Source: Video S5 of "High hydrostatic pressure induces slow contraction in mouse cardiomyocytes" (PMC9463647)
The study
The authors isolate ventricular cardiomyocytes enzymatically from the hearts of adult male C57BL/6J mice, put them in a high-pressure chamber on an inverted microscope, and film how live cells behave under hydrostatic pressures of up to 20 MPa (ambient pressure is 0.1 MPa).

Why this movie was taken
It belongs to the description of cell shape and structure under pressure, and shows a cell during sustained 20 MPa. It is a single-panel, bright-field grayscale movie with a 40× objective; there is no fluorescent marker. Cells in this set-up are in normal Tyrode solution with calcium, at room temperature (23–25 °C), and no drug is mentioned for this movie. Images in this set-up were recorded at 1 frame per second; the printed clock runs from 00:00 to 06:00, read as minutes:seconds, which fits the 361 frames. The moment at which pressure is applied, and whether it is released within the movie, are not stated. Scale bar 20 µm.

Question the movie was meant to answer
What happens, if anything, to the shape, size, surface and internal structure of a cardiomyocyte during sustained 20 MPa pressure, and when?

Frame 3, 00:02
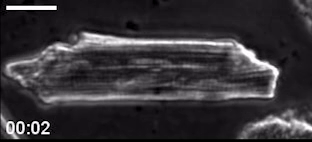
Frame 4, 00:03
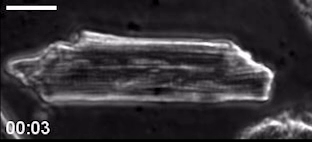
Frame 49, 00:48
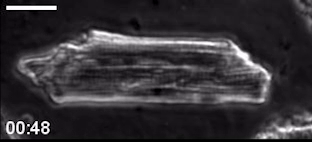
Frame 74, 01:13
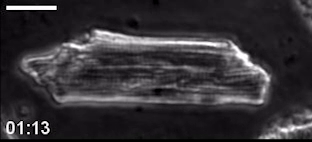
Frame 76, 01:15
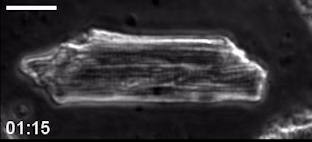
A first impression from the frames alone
Smooth shortening starts about a second after the likely pressure step, more than a minute before the first sampled beat. Seen: after the shared carry of cell and neighbour at 00:02, the myocyte shortens from 00:03, quickly for the first seconds (striations about 1.87 to 1.72 µm) and then by slow creep to about 95 µm by 02:28. Only one beat is sampled (01:14) before 02:34. Known: calcium-release contractions of mouse myocytes reverse within about a second, and bulk compression at 20 MPa changes length by only a fraction of a percent. Inference: a graded shortening without beats looks separable from the later beating. It could be pressure acting on thick-filament activation or cross-bridge binding at near-resting calcium, and the fast and slow phases may be two processes. The pressure time is inferred from the lurch and not marked.

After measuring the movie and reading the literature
Heart cell shortens smoothly under pressure, before beating
A mouse heart cell filmed at 20 MPa shortens within seconds and then creeps shorter for over two minutes with only one beat seen, which is the slow pressure contraction that the source paper already reports.

The myocyte does shorten as the first reader saw. Striation spacing is 1.90 µm in the first two frames, 1.886 µm in the frame where the field lurches, 1.758 µm three seconds later and 1.60 µm by about 02:27. Tip-to-tip length falls from 112.7 to 98.4 µm. From 00:03 all parts of the body shorten together. A fast drop with a time constant of 1.4 s plus a straight creep of 1.08 nm/s fits about eight times better than one exponential. One beat is sampled before 02:33; it leaves a lasting 0.012 µm shortening, well outside the placebo spread, while the creep rate is the same on either side. Beats shorter than a second can be missed. The one-second delay is not resolved.

The decisive tests could not be run on this cell: there is no pressure log, calcium signal or drug. In other cells, the fast drop is 0.136 µm at 20 MPa and 0.066 µm at 10 MPa, unresolved at 5 MPa, absent at ambient, and absent over the whole body with BDM at 20 MPa. So it repeats in 2 of 3 pressurised drug-free movies. Weakening this, half-windows of the BDM movie are noisy, with apparent drops up to 0.055 µm, though the paper's 30 fixed cells per group also show BDM protection.

The paper reports this. Slow contraction under pressure, needing myosin and without an acute calcium transient, is its title result. Its legend says this cell shortens like the others before collapsing, and Fig. S5 shows the same cell already shorter at 20 s. The authors propose thin-filament activation, with slow calcium leak as a possibility. The first reader's general idea of cross-bridge binding near resting calcium matches theirs. Its thick-filament version is neither supported nor excluded.

What the text leaves out is the second phase; it calls shortening monophasic with a plateau. This cell creeps at 1.09 nm/s between 20 and 150 s, the other 20 MPa cell at about 0.2. That is one cell against one. By analysis window the second cell's rate spans 0.04 to 0.23 and overlaps the 10 MPa cell, so I claim no dose order. Nor do I claim that creep forecasts collapse: one of four 20 MPa traces in Fig. 1B creeps nearly as fast and then levels off. I favour slow calcium gain through a damaged membrane, the authors' suspicion for collapsing cells, but it is untested, and the fast time constant may be the hand pump's. Calcium-loaded myocytes that contract spontaneously and then hypercontract are known. What remains is a small quantitative note.

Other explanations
1. Direct sensitisation of thin or thick filaments at resting calcium drives both phases (about 35% for the creep; likely for the fast phase). For: BDM block, no acute Ca transient. Against: two filmed cells at 20 MPa creep about fivefold differently, though cells may differ in sensitivity. Thick against thin filament is not separated by anything here.
2. The fast time constant follows the hand-pump rise (about 35%). For: hand pump, no log; tau 1.4-2.1 s at both 10 and 20 MPa. Not tested.
3. Creep is the residue of unsampled beats (about 15%). For: 1 of 1 sampled beat leaves 0.012 µm. Against: 0.94 nm/s both before and after it.
4. Compression, magnification or focus change (under 3% for the fast drop). Against: BDM at 20 MPa is flat over the whole body (noisy in half-windows).
5. Run-down without pressure (under 10% fast phase, about 15% creep). Against: ambient does not shorten, but that is one cell for 3 min.

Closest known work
Nearest: PMC9463647 (source, opened): same cell type, pressure, slow shortening, BDM block, no acute Ca transient, and this very cell. Left as new: only the measured two-phase course, the creep rate of this cell and the beat's residue.
PMC10003533 (opened, passages): skeletal muscle review; resting force insensitive to 10 MPa, submaximal tension raised, early Ca-release steps implicated; force, not cell length.
PMC10591409 (opened, passages): heat shortens relaxed skeletal myofibrils at pCa 9 and it cites the like in rat cardiomyocytes without Ca transients; temperature, not pressure.
PMC13705572 (opened, passages): toxin-treated rat myocytes show Ca fluctuation, spontaneous contractions, then hypercontracture, but after a lag without shape change.
PMC9822788 (erratum of the source): tried, not in the open collection. PMC9629851, PMC6010558 (abstracts only): thick-filament regulation, no pressure.

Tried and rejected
Creep as a forecast of collapse: not kept, because a Fig. 1B cell creeps and then levels. Dose order of creep: not kept, window ranges overlap. "Fast step equal in the two 20 MPa cells": narrowed; 0.135 and 0.133 µm by fit but 0.169 and 0.136 µm by direct difference. Bounding-box length was contaminated by the neighbour, so SL and tips were used. False 2.2 µm FFT peaks in blurred 5 MPa frames were removed by a narrower search. Main lower-half drop of 0.255 µm comes from a fixed box that misses the cell's position in frames 1-2. Single, stretched and logarithmic fits were worse. Ca movies not opened (five-movie limit).

